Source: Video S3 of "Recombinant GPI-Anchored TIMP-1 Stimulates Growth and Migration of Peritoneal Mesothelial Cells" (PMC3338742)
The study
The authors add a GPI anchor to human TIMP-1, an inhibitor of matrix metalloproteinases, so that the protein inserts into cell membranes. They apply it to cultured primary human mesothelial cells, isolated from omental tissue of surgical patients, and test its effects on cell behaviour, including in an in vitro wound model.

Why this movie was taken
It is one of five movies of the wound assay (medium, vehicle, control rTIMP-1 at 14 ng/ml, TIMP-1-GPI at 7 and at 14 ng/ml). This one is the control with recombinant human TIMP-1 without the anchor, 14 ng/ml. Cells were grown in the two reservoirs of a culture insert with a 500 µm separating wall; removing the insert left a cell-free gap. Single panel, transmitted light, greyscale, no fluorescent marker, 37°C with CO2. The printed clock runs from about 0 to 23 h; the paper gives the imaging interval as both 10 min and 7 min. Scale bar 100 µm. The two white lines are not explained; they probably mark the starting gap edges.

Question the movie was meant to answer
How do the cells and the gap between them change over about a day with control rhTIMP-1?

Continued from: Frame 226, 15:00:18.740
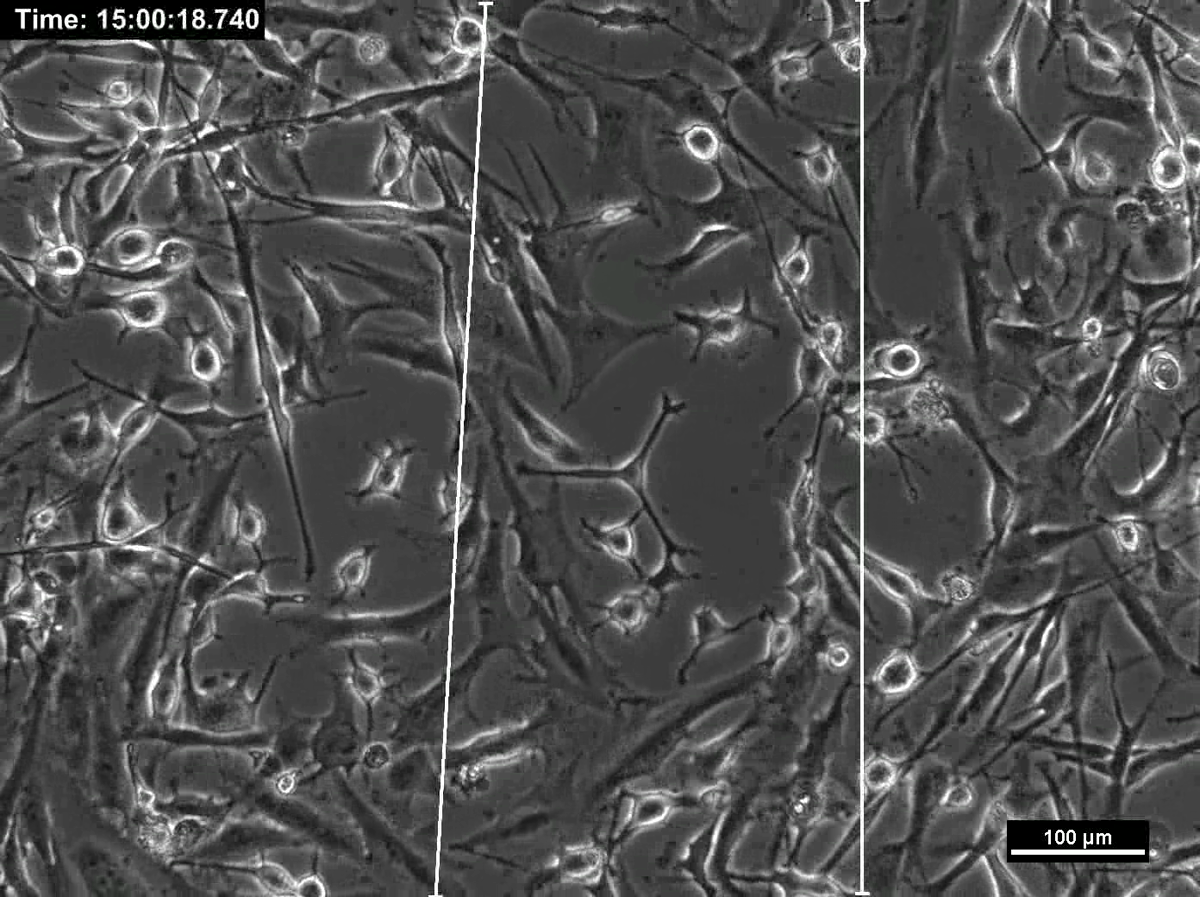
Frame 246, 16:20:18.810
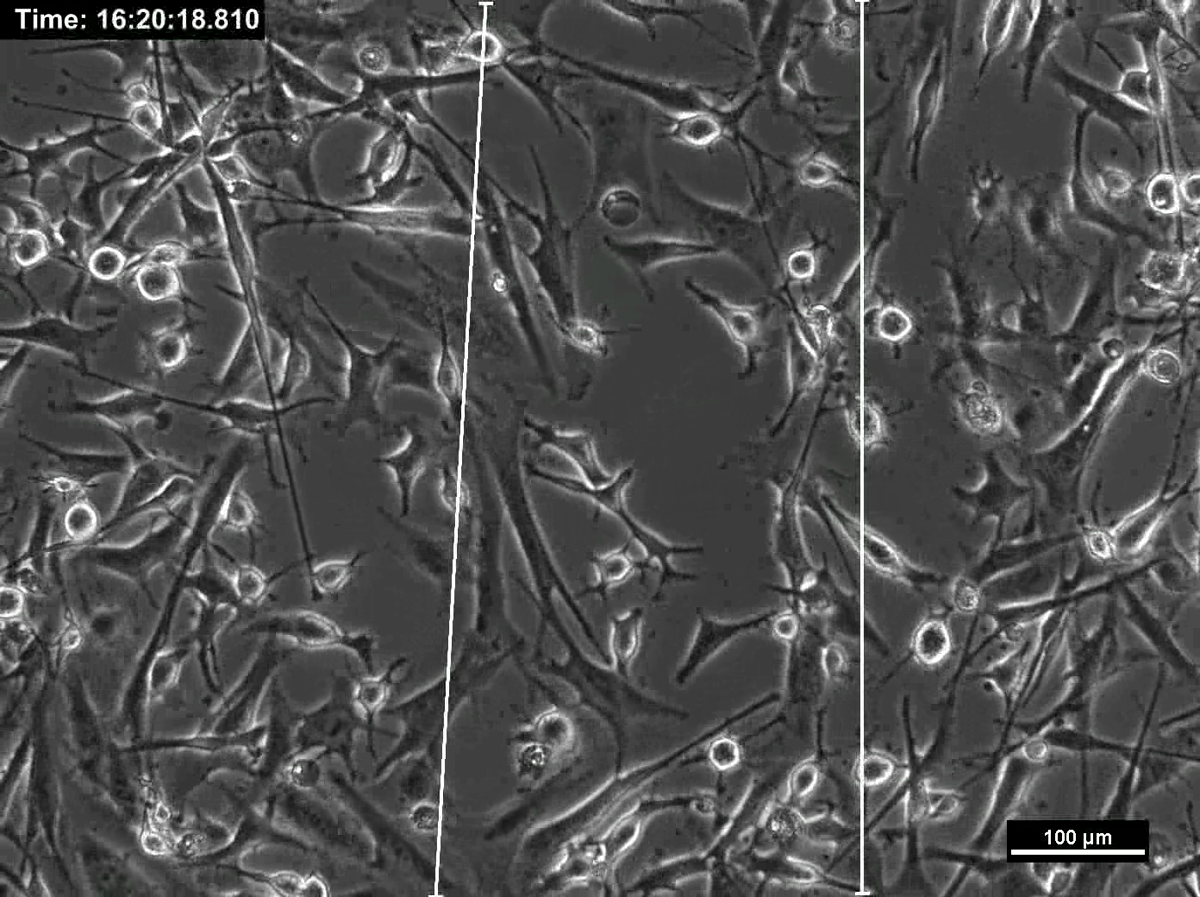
Two thin cells at the first-margin side of the gap collapse and a third swells, so contraction and probable death again open more bare ground than spreading fills. The flat cell that had reached toward the many-armed star condenses by 15:20 into a small body with short arms. Just above it, a crumpled cell becomes by 15:40 a smooth, low-halo sphere, probably swelling after its membrane failed. Lower down, an elongated cell shortens and rounds up by 15:40–16:00 against the grainy remnant of the cell that died behind this margin hours ago; its smooth, bright rim fits contraction rather than death.

The tripod holds its forked arm until 16:00, then draws it in about 60 µm by 16:20, while the star elongates toward the opposite margin.

Behind the first margin, the long spindle's body thins and withdraws while its tip stays anchored by a fine process, so its extension has not carried the body forward. Two neighbours do spread there, one advancing about 40 µm.

Near the opposite margin, the grainy residue shifts about 35 µm away from the edge and regains a bright rim without spreading. It may be carried by, or lie on, a neighbour that has rounded up, which phase contrast cannot separate.

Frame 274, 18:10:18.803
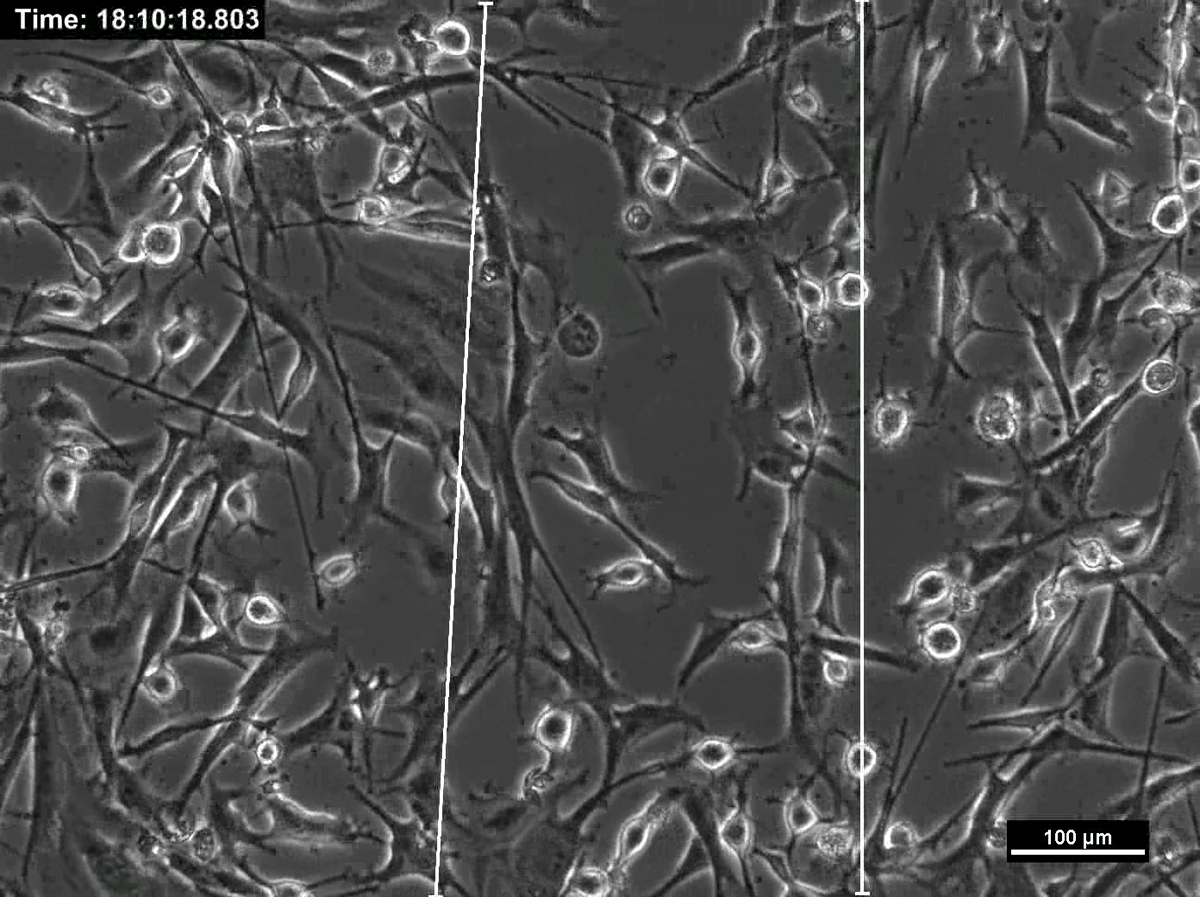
Spreading now regains ground mostly behind the first margin, while death and sideways alignment keep the gap open. The long spindle there pulls its body back toward a knot of cells, most clearly after 17:00, leaving only its fine process attached. Beside it, very thin cells broaden over bare substrate, a compact cell flattens by about 17:10, and a star-shaped cell crawls roughly 70 µm along the margin with a trailing tail.

In the gap, the crumpled cell becomes a dark, grainy, low-halo sphere by 17:10. This repeats its neighbour's earlier change and makes death likelier than contraction. That neighbour's smooth sphere shrinks to a small granular body after 17:30, as expected if a leaky cell is collapsing. The many-armed star turns into a spindle parallel to the opposite margin, so polarising no longer carries it across; nearby cells may be guiding it.

In the opposite sheet, one spindle rounds up by 17:30 and then shifts against a round cell, while another elongates into the collapsed patch. Contraction and recovery therefore still coexist.

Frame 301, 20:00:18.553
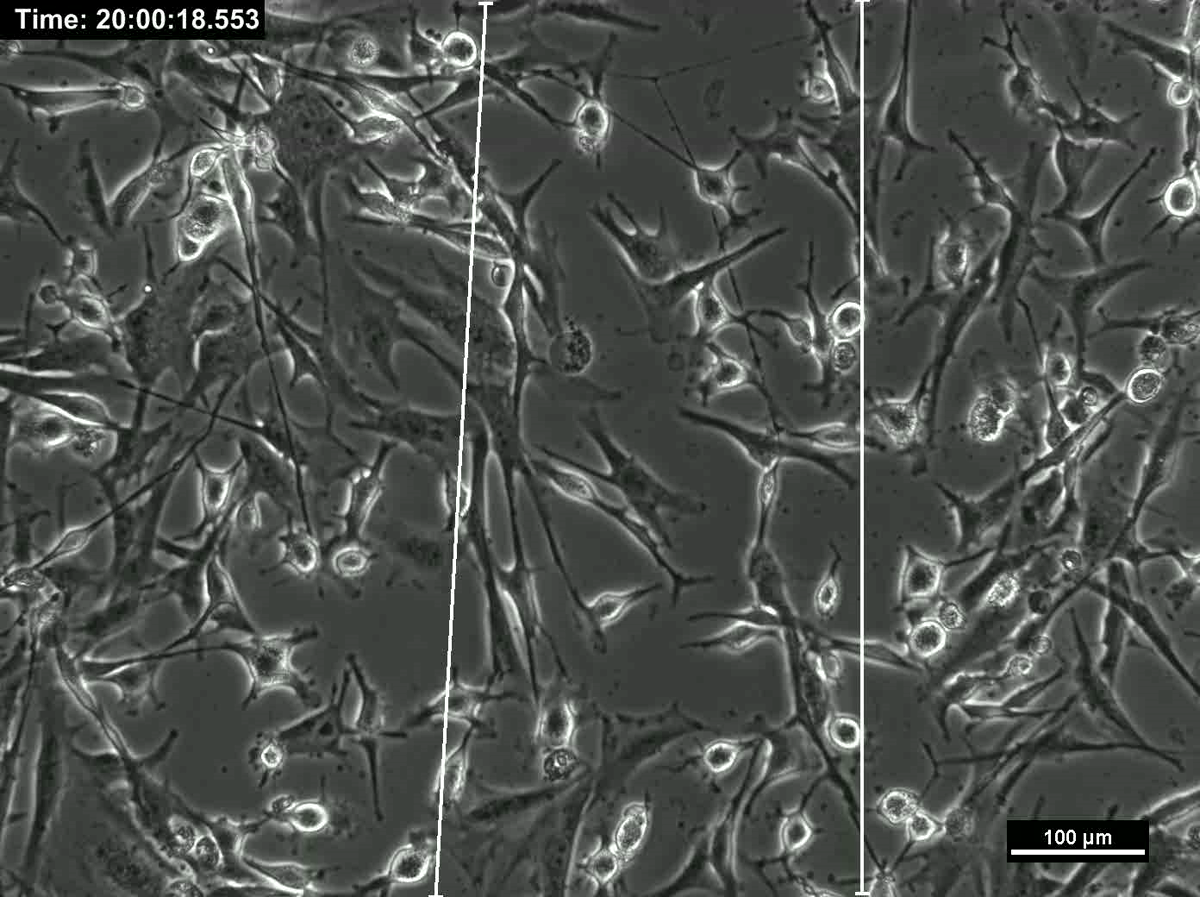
Cells keep respreading around fragments of dead neighbours, and two of these fragments are drawn closer to living cells. In the gap, a small granular body, apparently the collapsed sphere followed earlier, shifts about 60 µm until it touches a rounded cell. Lower down, a grainy remnant tethered to a round cell by a short stalk is pulled in close by about 18:40, as the stalk shortens. They are probably towed by sticky membrane or retraction fibres; a neighbour could instead be clearing them, but uptake is not shown here. The other dark sphere shrinks and roughens, repeating the first one's course and strengthening the case for death.

Behind the first margin, a rounded cell flattens by about 19:00, and thin neighbours cover more of the bare patch. The star that crawled along this margin loses its tail and compacts.

A cell at the opposite margin extends a pointed arm about 40 µm into the gap, while a blebbed cell behind regains processes. The spindle ahead of them contracts by about 18:40 and stays compact, so the fronts draw nearer locally without sealing. Higher in the gap, the thin cells that had covered it narrow and retract, and bare ground there widens.

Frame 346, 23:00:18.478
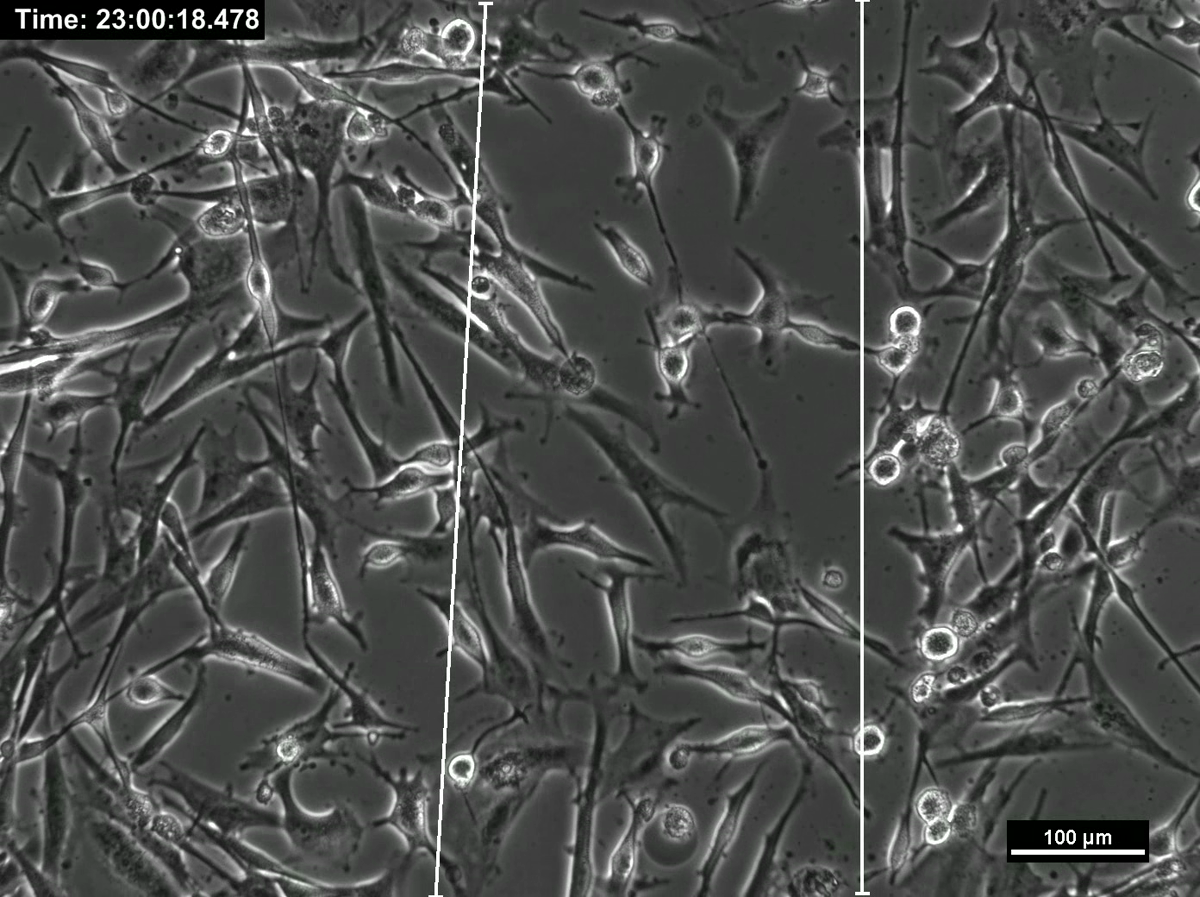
At the end of the day, cells bridge the lower gap as overlapping spindles while contraction and death reopen the upper part, so the wound is crossed but not sealed. Low in the gap, a compact cell rounds by 21:20, sends out short arms and is a long spindle by 22:30. From about 22:00, cells from the opposite side spread beside it, nearly joining the two margins. Higher up, narrowing cells leave wide openings, and the gap is now barer than it was between 13:00 and 15:00.

Just above the spindle, a broad cell at the opposite margin rounds up by 21:00 and loses its link to a column of cells, whose upper member then draws down and crumples. Higher still, a many-armed cell and a spindle form a new thin link to that margin.

One small spindle becomes a low-halo sphere by 21:00 and never respreads, so it is probably dead. Near the bottom, a rounded cell swells a clear blister by 22:00, suggesting membrane failure.

Behind the first margin, rounded and star-shaped cells elongate across the bare patch. Recovery is thus mainly spindle-like rather than a mesothelial pavement. The medium and vehicle wells also stay open and the TIMP-1-GPI wells nearly fill, so soluble TIMP-1 does not reproduce the anchored protein's result here.

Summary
Mesothelial cells reseal bare ground by polarising, crawling and holding neighbours; here, contraction kept undoing that work. At 0:00 two dense, mixed sheets faced an empty gap of about 300 µm. By 0:40 many cells in both sheets had narrowed or rounded while still tethered by thin fibres, probably because actomyosin tension exceeded adhesion. From about 1:40 edge cells entered the gap, mostly singly, and from 3:20 some rounded cells respread and migrated, so rounding was often reversible. Cells first bridged the gap near 5:50, but stretched single cells in the middle repeatedly lost and re-formed contacts. Broad, thin cells did better: they covered the gap above the bridge by about 10:20 and below it by about 13:00, when only about a quarter of the gap was bare. It then reopened, first in the middle and later above, to about 40% bare by 23:00, with overlapping spindles nearly joining the margins low down. Probable deaths, with cells turning grainy and low in halo, were clear from about 8:30 and continued throughout. At least two cells divided, at 8:00 and 9:10, too few to explain the filling, so migration and spreading probably supplied most of it.

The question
The movie answers the descriptive question clearly. With control rhTIMP-1, cells entered and crossed the gap within a day but did not seal it. The gap is empty at 0:00, holds scattered cells at 4:00, has a narrow bridge at 7:50, is fullest at about 13:00–15:00 with an opening left in the middle, and is barer again at 23:00. Bare patches opened within the sheets too. The companion wells, one per condition, add context. Medium and vehicle cells also contracted within the first hour, entered their gaps and stopped short, with about 45–50% of the gap covered at 23:00 against about 65% here. The two TIMP-1-GPI wells did not contract and reached 85–90%. Soluble TIMP-1 therefore behaved much like the controls, and neither caused the contraction nor abolished migration. Its higher cover than medium or vehicle cannot be credited to it, because this well began denser and with a gap of 300 rather than 480–560 µm; replicates are needed.

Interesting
1. Both sheets contracted within 40 minutes, including far from the edges, and so did medium and vehicle wells, but not the TIMP-1-GPI wells. Soluble TIMP-1 is thus not the cause. Either anchored TIMP-1 protects cells, perhaps by preserving adhesion proteins, or those wells met a different change of medium, temperature or pH. Compare replicate unwounded wells in randomised positions, pre-equilibrated medium, a broad MMP inhibitor and a ROCK inhibitor, with live RhoA and Rac reporters.

2. The mixed sheets ended as loose, mostly spindle-shaped cells. This could be mesothelial-to-mesenchymal transition, which cytokines induce in omental mesothelial cells [PMC3621952], loss of flat cells, or spread of spindle cells already present, perhaps including fibroblasts. Cells in the nearly filled TIMP-1-GPI wells are also elongated, but packed in parallel, so it is looseness more than shape that goes with failure. A change of identity is a guess. Stain for cytokeratin, calretinin, E-cadherin and α-SMA over time, and track single cells.

3. Probable dead cells became low-halo spheres or fragments, several of them ending against living cells. Neighbours might be clearing them, or retraction fibres merely towing them. Death is likely in several cases; engulfment is unproven. Use annexin V, a caspase reporter and propidium iodide for death, and pH-sensitive labelled debris with confocal imaging for uptake.

